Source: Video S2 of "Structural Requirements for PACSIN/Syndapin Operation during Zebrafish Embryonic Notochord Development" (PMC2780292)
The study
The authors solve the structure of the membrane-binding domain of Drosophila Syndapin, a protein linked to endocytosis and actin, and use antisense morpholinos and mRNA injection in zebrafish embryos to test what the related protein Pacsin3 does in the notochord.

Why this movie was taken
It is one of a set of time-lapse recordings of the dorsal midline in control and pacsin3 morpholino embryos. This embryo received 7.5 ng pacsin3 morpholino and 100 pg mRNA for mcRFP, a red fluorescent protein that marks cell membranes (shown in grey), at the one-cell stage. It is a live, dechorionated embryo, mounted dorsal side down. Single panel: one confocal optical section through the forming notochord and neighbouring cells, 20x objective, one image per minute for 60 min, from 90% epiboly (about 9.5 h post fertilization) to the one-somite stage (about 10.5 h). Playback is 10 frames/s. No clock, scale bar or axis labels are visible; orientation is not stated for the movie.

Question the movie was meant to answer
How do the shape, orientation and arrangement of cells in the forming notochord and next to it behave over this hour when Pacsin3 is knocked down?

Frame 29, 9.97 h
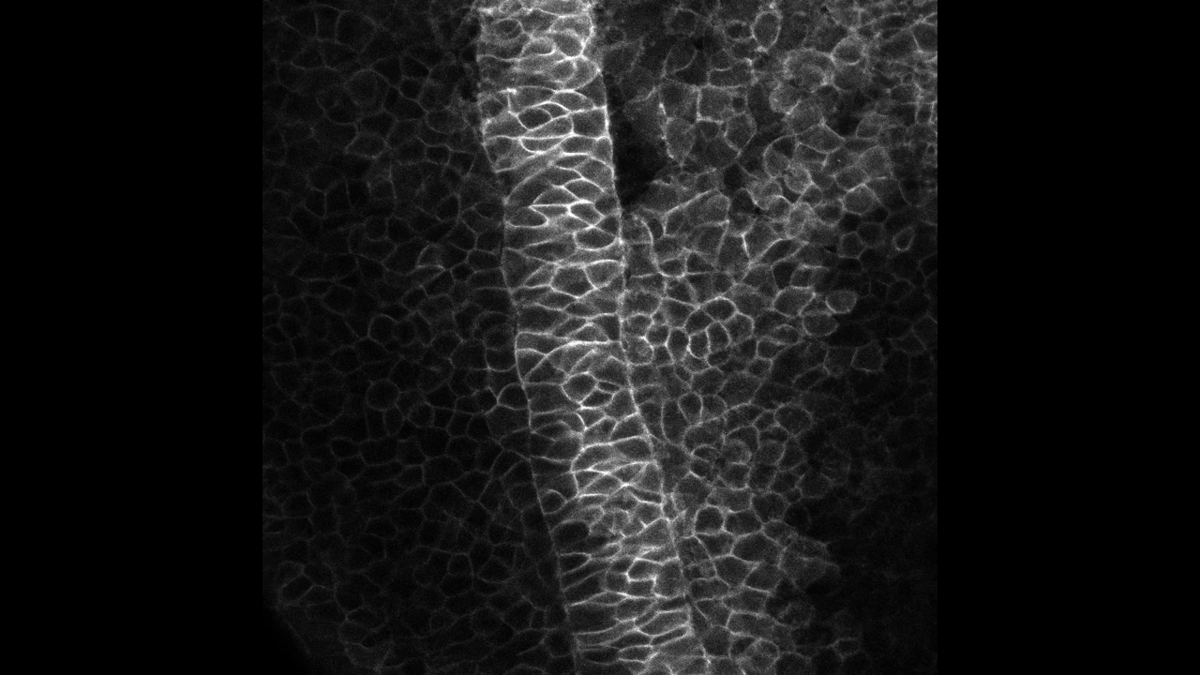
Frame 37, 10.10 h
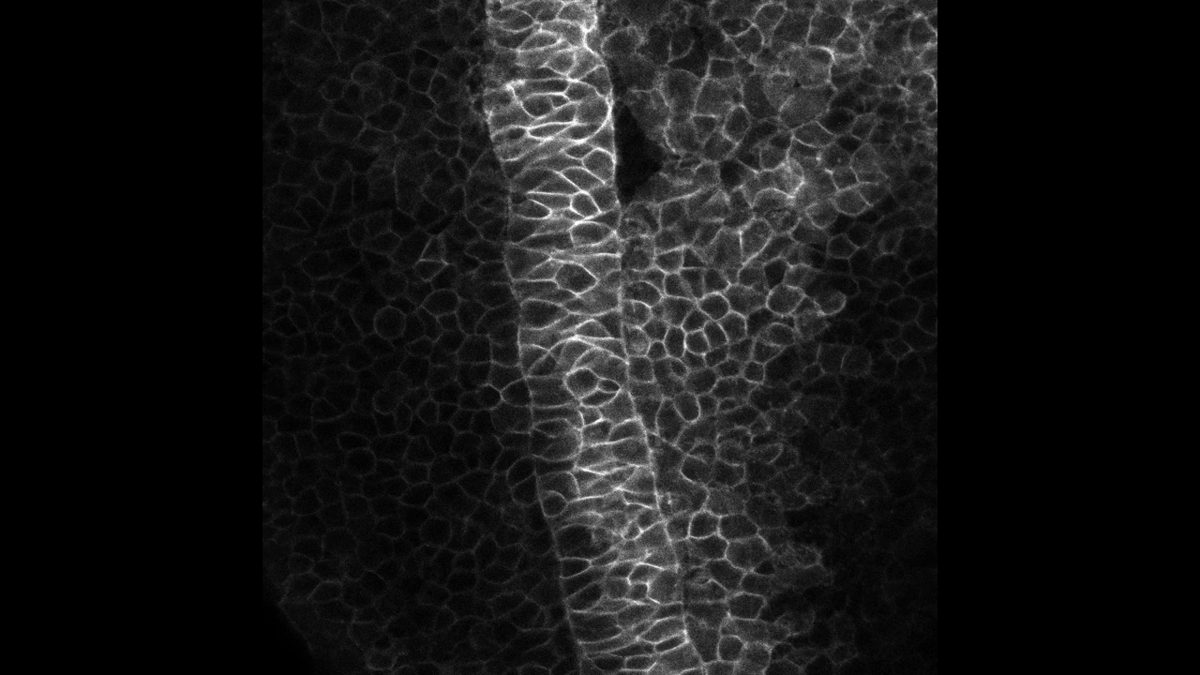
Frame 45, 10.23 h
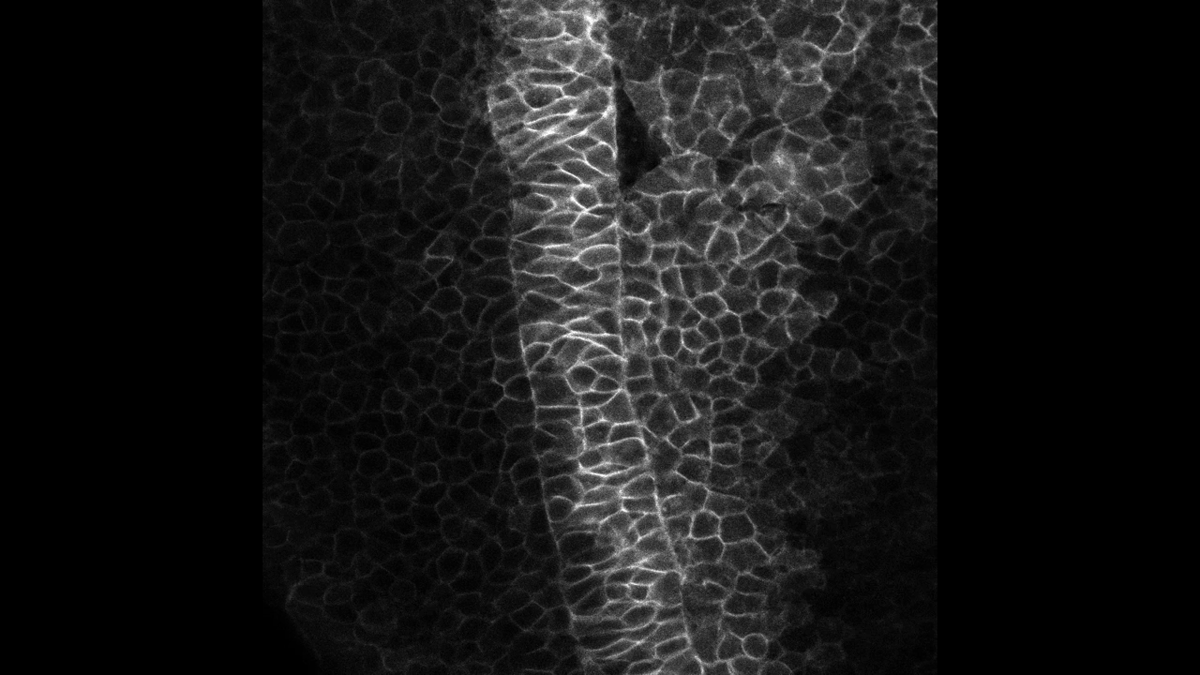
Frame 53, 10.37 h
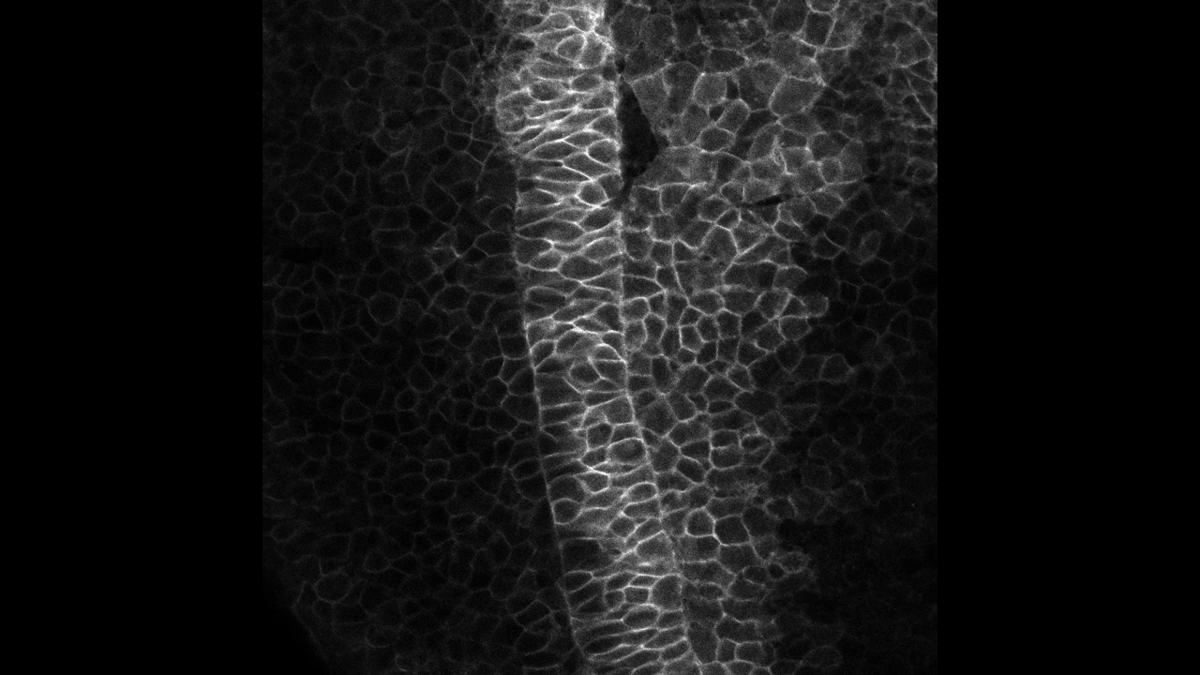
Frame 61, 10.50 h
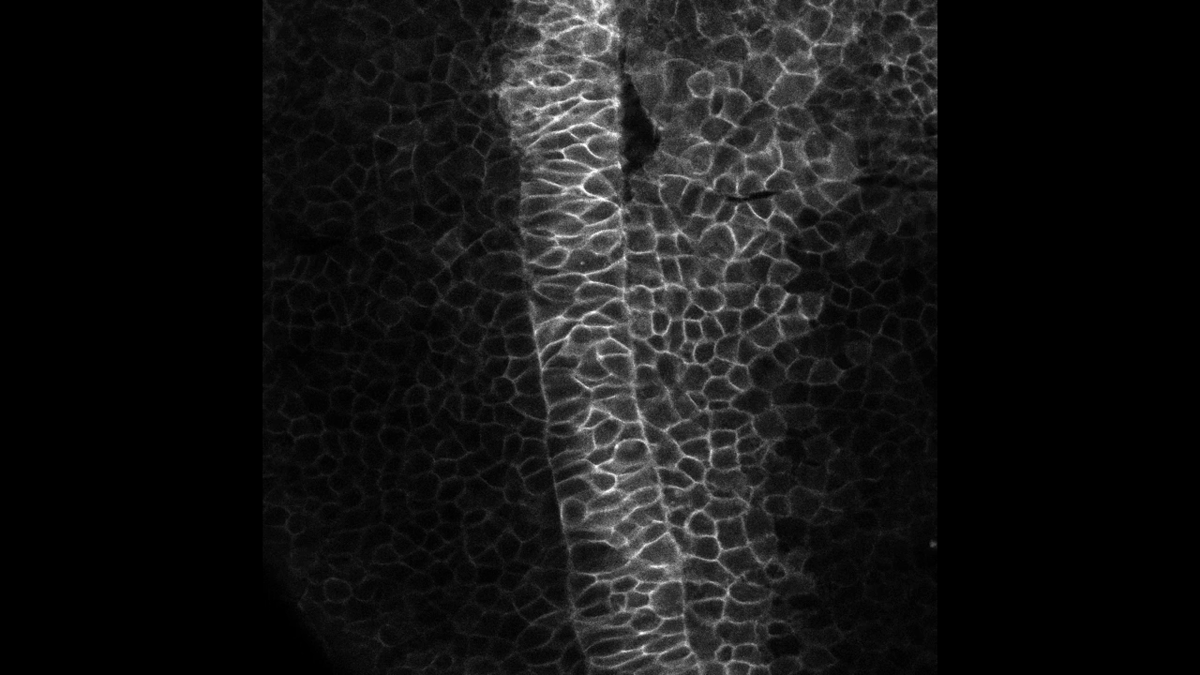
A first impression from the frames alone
A transverse slit, in line with the notochord gap, may be the first paraxial mesoderm boundary. A thin dark cleft becomes distinct between flanking cells at about 10.12-10.23 h. It lies roughly perpendicular to the notochord and persists to the end, and a second dark line appears farther lateral at nearly the same level. From about 10.3 h, cells between the slit and the notochord form a transverse row. The tissue on the gap side is looser and larger-celled, and the tissue below is compact. The notes treated the gap and slit as separate adhesion faults. Their shared level, their orientation and the one-somite end stage suggest one forming interface, either the head mesoderm/trunk boundary or the first somite furrow. If so, anterior is toward the gap end, and tissue segmentation starts on schedule in this morphant. Furrow formation at about this stage is established; the identity of this slit is inference.

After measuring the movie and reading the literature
A transverse slit is probably an early somite furrow
In one zebrafish embryo with reduced Pacsin3, thin slits open at about the same level on both sides of the forming notochord as body segmentation begins, and similar paired slits appear in one control embryo, so they are probably an ordinary early body-segment boundary.

The identity of the slit is not proved: there is no boundary marker, depth series or later recording, and only one morphant is usable. What is seen is a transverse black cleft in the right flank of the Pacsin3 morphant, near the lower tip of the notochord gap. It is visible by eye from frame 45. An unguided detector on all 61 frames gave no hit before frame 48, then this slit in 10 of the last 14 frames. The movie has no splices or jumps.

The first reader missed a partner. On the dim left flank a second cleft is detected from frame 49, also in 10 of the last 14 frames, and nothing else in the movie is detected. Their axial levels differ by about 10-28 pixels, depending on how notochord tilt is fitted, or about one cell. An earlier closer match used a tilt judged by eye and is dropped.

The control embryo also has slits on both flanks, right in 9 and left in 17 of 50 frames, and in three sampled frames where both are found their levels differ by 30, 27 and 3 pixels. So the slit is not specific to Pacsin3 loss. This makes an ordinary early paraxial boundary the best reading, about 75%. Whether it is a somite furrow or the head/first-somite interface cannot be told.

Several results count against a confident reading. In Video S3 both open clefts vanish after frames 14-15. A straight border seems to replace the right one, but that is by eye and a line scan did not recover it. A second line one plausible somite length away is faint and never passed the strict detector. The control has other dark-space hits in 10 of 50 frames. The severe morphant gave none in 31 sampled frames, although its section is poor. Changing section level may shift the apparent onset.

Two parts of the original claim are weak. The gap predates the slit and is seen only on the right, so one shared interface is not shown. 'On schedule' cannot be tested with nominal staging and one embryo each. The looser gap-side tissue is real but modest and present from frame 1.

The paper does not describe the slit, and Fig. 6 crops it out, though it labels the end of the movie one-somite stage and shows segmental myoD in morphants later. The nearest paper opened already places first-somite patterning in this window. This is a probable identification of a normal event; mechanism and any role of Pacsin3 are untested.

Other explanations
1. Adhesion fault or tear from Pacsin3 loss or mounting (about 12%). For: the open cleft closes again; neighbouring gap; extra control hits show that dark spaces are common in flank mesoderm. Against: paired at one level; also present in the control, so not specific to Pacsin3 loss.
2. Focus/section change revealing an older space (about 10%, mainly about onset and closure). For: single section; right gap-side brightness rises 47 to 71 while the compact side falls 78 to 63; left flank dim. Against: two separate sites one frame apart, with sharp cell outlines around them.
3. Endoderm or yolk-cell edge (under 5%). Against: black lumen with cell membranes on both sides.
4. Chance spaces (under 5% in the main movie: 20 of 20 hits belong to the two slits; weaker in S1, where 10 of 50 frames have other hits).

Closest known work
Nearest: PMC3377618 (opened at passages): the first three zebrafish somites are pre-patterned between 90% epiboly and bud, with one or two mespb stripes in wild type; her1 mutants lose those borders. Same window and tissue; differs: fixed gene expression, no membrane time-lapse of the furrow, no Pacsin3.
PMC2780292 (source, opened): somites form but are abnormal in morphants; first furrow not described.
PMC5847612 (opened at passages): live tracking of boundary cells, somites about 13-14.
PMC8863375 (opened at passages): a later notochord-endoderm cavity dependent on somites, in another plane.
PMC10102234, PMC4178057, PMC5541343: abstracts only.
That the first furrows appear at about 10.3 h is established knowledge. Left as new: only membrane-level views of paired slits in one mild pacsin3 morphant and one control.

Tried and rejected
Dark-blob detector: too permissive, flagged cell interiors. Combined script: no output, discarded and replaced by checks. Straight-line membrane scan: one z=4 bright line at y 194 in frame 45, near the slit, but no line recovered at the S3 border; counts as a failure to confirm that border. Left-right match of 1-8 px: withdrawn, tilt set by eye. Slit as one-sided: rejected. Fig. 6 arrow as proof of anterior: not relied on.

